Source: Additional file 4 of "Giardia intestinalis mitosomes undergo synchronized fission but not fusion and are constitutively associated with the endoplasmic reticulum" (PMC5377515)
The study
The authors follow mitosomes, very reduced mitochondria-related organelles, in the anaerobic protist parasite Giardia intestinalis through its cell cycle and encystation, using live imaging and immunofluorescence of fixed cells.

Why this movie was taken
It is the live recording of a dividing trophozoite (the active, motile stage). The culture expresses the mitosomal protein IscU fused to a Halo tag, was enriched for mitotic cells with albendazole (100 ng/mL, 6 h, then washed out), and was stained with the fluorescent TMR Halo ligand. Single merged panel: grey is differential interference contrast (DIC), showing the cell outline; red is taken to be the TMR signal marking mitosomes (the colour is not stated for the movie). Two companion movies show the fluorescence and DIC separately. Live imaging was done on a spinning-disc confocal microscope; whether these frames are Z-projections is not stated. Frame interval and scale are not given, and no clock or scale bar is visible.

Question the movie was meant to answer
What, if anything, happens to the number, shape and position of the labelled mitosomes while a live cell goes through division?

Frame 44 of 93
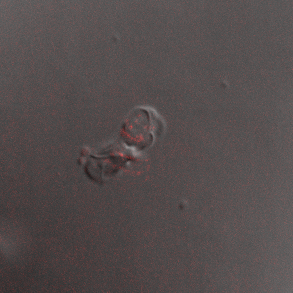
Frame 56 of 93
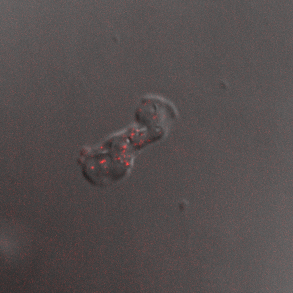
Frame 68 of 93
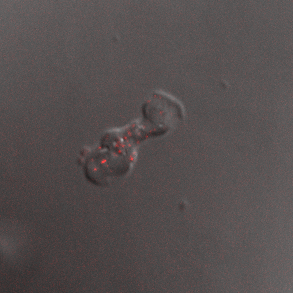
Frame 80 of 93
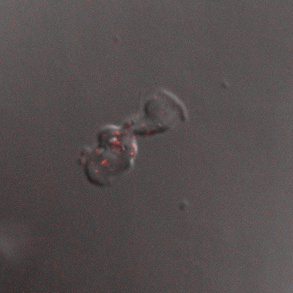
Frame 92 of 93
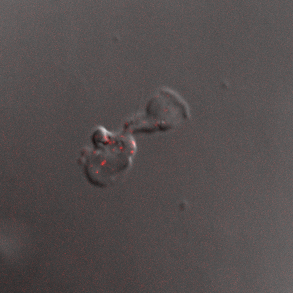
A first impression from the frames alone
Streak and compact mitosome turn together as a rigid unit while bridge mitosomes rearrange. Seen: the streak stays almost in place while its long axis tilts. The compact spot swings round it by roughly 30 degrees at nearly constant spacing, mostly after about frame 60. Over the same frames, mitosomes near the bridge spread, bunch and cross it. Established (cited in the summary): in interphase, a central mitosome array is tied to axonemes. Inference: the two objects may sit on one cytoskeletal frame (basal bodies or axonemes) that turns as the daughter reorients its flagella. Their rotation would then report an otherwise invisible cytoskeletal rearrangement. Turning of the whole daughter about the debris, or a stiff region of cytoplasm, could look the same.

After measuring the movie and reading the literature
The whole daughter cell turns, not two mitosomes
In one filmed dividing Giardia cell, two bright mitosomes in one daughter appear to swing together by about 30 degrees, but that daughter's edge and its other trackable mitosomes turn the same way, mostly by similar amounts, so the movie mainly shows a daughter cell pivoting and not an internal frame turning by itself.

What could not be tested comes first: there is one daughter of one dividing cell, in 2D, with no marker for basal bodies, axonemes or nuclei. The companion movies are channels of the same recording. Neither the identity of the streak nor the cause of the turn can be settled.

The first reader saw a bright streak and a compact spot swing together and proposed a basal-body or axoneme frame turning inside the cell. The motion is real. The streak barely moves (about 1.5 px); the spot swings round it by 29 degrees counter-clockwise at near-constant distance, and the streak's axis tilts by about 25 degrees. Some 12 degrees of the spot's turn come before frame 60.

The reader's own refutation test asks whether the daughter's outline and its other mitosomes turn too. They do. In an unselected census from frame 62, 6 of 6 other trackable mitosomes turned the same way, by 11-28 degrees, against 15 for the pair; from frame 74, 9 of 9 did, by 4-23 degrees, against 12. Five tracks were lost. The rim in DIC turned 23.5-33.5 degrees over frames 50-91, depending on centre and method, while the debris beside it stayed within half a degree. The rim method returned known injected turns exactly.

The turn is not that of a rigid body. Between frames 50 and 56 the spot turned 5 degrees while the rim did not turn; the right-hand mitosome hardly turned before frame 60 and moved away from the streak by about 8 px. Bridge-side mitosomes turned least. An annulus without streak and spot gave 42 degrees, at a weak match, and interior DIC was too poorly matched to use. On a gradient image the rim result held, but the debris control failed at two of three centres. Stretching by the bridge or roll out of the plane would give such differences; a lag of a few degrees between deep cytoplasm and rim is not excluded.

The best account is that this daughter pivots about a point near the streak, with deformation on top (likelihood 0.90). That tension between the daughters drives it is inference.

The streak may be the central mitosome array, which the source paper places with the basal bodies and a later paper ties to axonemes. But no clear turn of the pair relative to its cell remains to report a hidden cytoskeletal change.

The source passages read do not describe the turn, noting only that dividing cells move rapidly; its stills file could not be opened. The nearest paper opened already shows mitosomes holding their places in living cells. One turning daughter adds little. Interest is low.

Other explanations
1. Basal-body/axoneme frame turns inside a still daughter (reader's idea). Needed test: a turn of the pair left over after subtracting the cell. For: about 5 deg of pair turn without rim turn in frames 50-56; a central array is tied to axonemes (PMC8422661). Against: over frames 62-91 pair (15 deg) and rim (11.5-16 deg) agree, and 6 of 6 other spots turn too. Likelihood 0.03.
2. Deep cytoplasm turns more than the cortex, as the main cause. For: interior DIC texture 41 deg cumulative against 22-30 for the rim; early 5 deg difference. Against: direct interior match is poor (r = 0.36, 30 deg), and the rim catches up by frame 62. Likelihood 0.05 as main cause; a difference of several degrees is not excluded.
3. Stage or image rotation, drift, splice. Against: debris at -0.5 to +0.5 deg in DIC; constant crop offset. Excluded.
4. Out-of-plane roll or stretching. For: unequal spot angles, changing outer distances. Against as main effect: streak-spot length is nearly constant and the rim turns. Probably contributes; not separable in 2D.

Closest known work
Nearest: PMC5142787 (passages opened). Live tracking of GFP-labelled mitosomes shows no significant movement in the cytosol over 30 min and no motility over 1.5 h. Same: mitosomes hold their places. Differs: no turning daughter in passages read. Left as new: one dividing daughter whose mitosomes are carried round as it turns, which follows from that result.
PMC5377515 (source, opened): stable interphase arrangement; dividing cells move rapidly.
PMC8422661 (passages opened): central mitosomes linked to axonemes by a microtubular fibre; live partitioning in mitosis. Offers an identity for the streak; no daughter rotation in passages read.
PMC3338651 (passages opened): IscU-Halo label used for live imaging; no such rotation in passages read.
PMC8011197, PMC6562232 (search results only, not opened): Giardia cytokinesis.

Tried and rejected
Merged-red against fluorescence at zero offset gave r about 0.03; cause was the crop offset. Debris localisation by intensity minimum did not lock on; the polar-sector control replaced it. Direct interior DIC registration matched poorly (r = 0.36). Gradient-image debris control failed at two of three centres. Injected-rotation test of the rim method was run and passed, but it turns the shading with the image, so it does not remove shading bias; the gradient image is only a partial check. Five census tracks were lost.

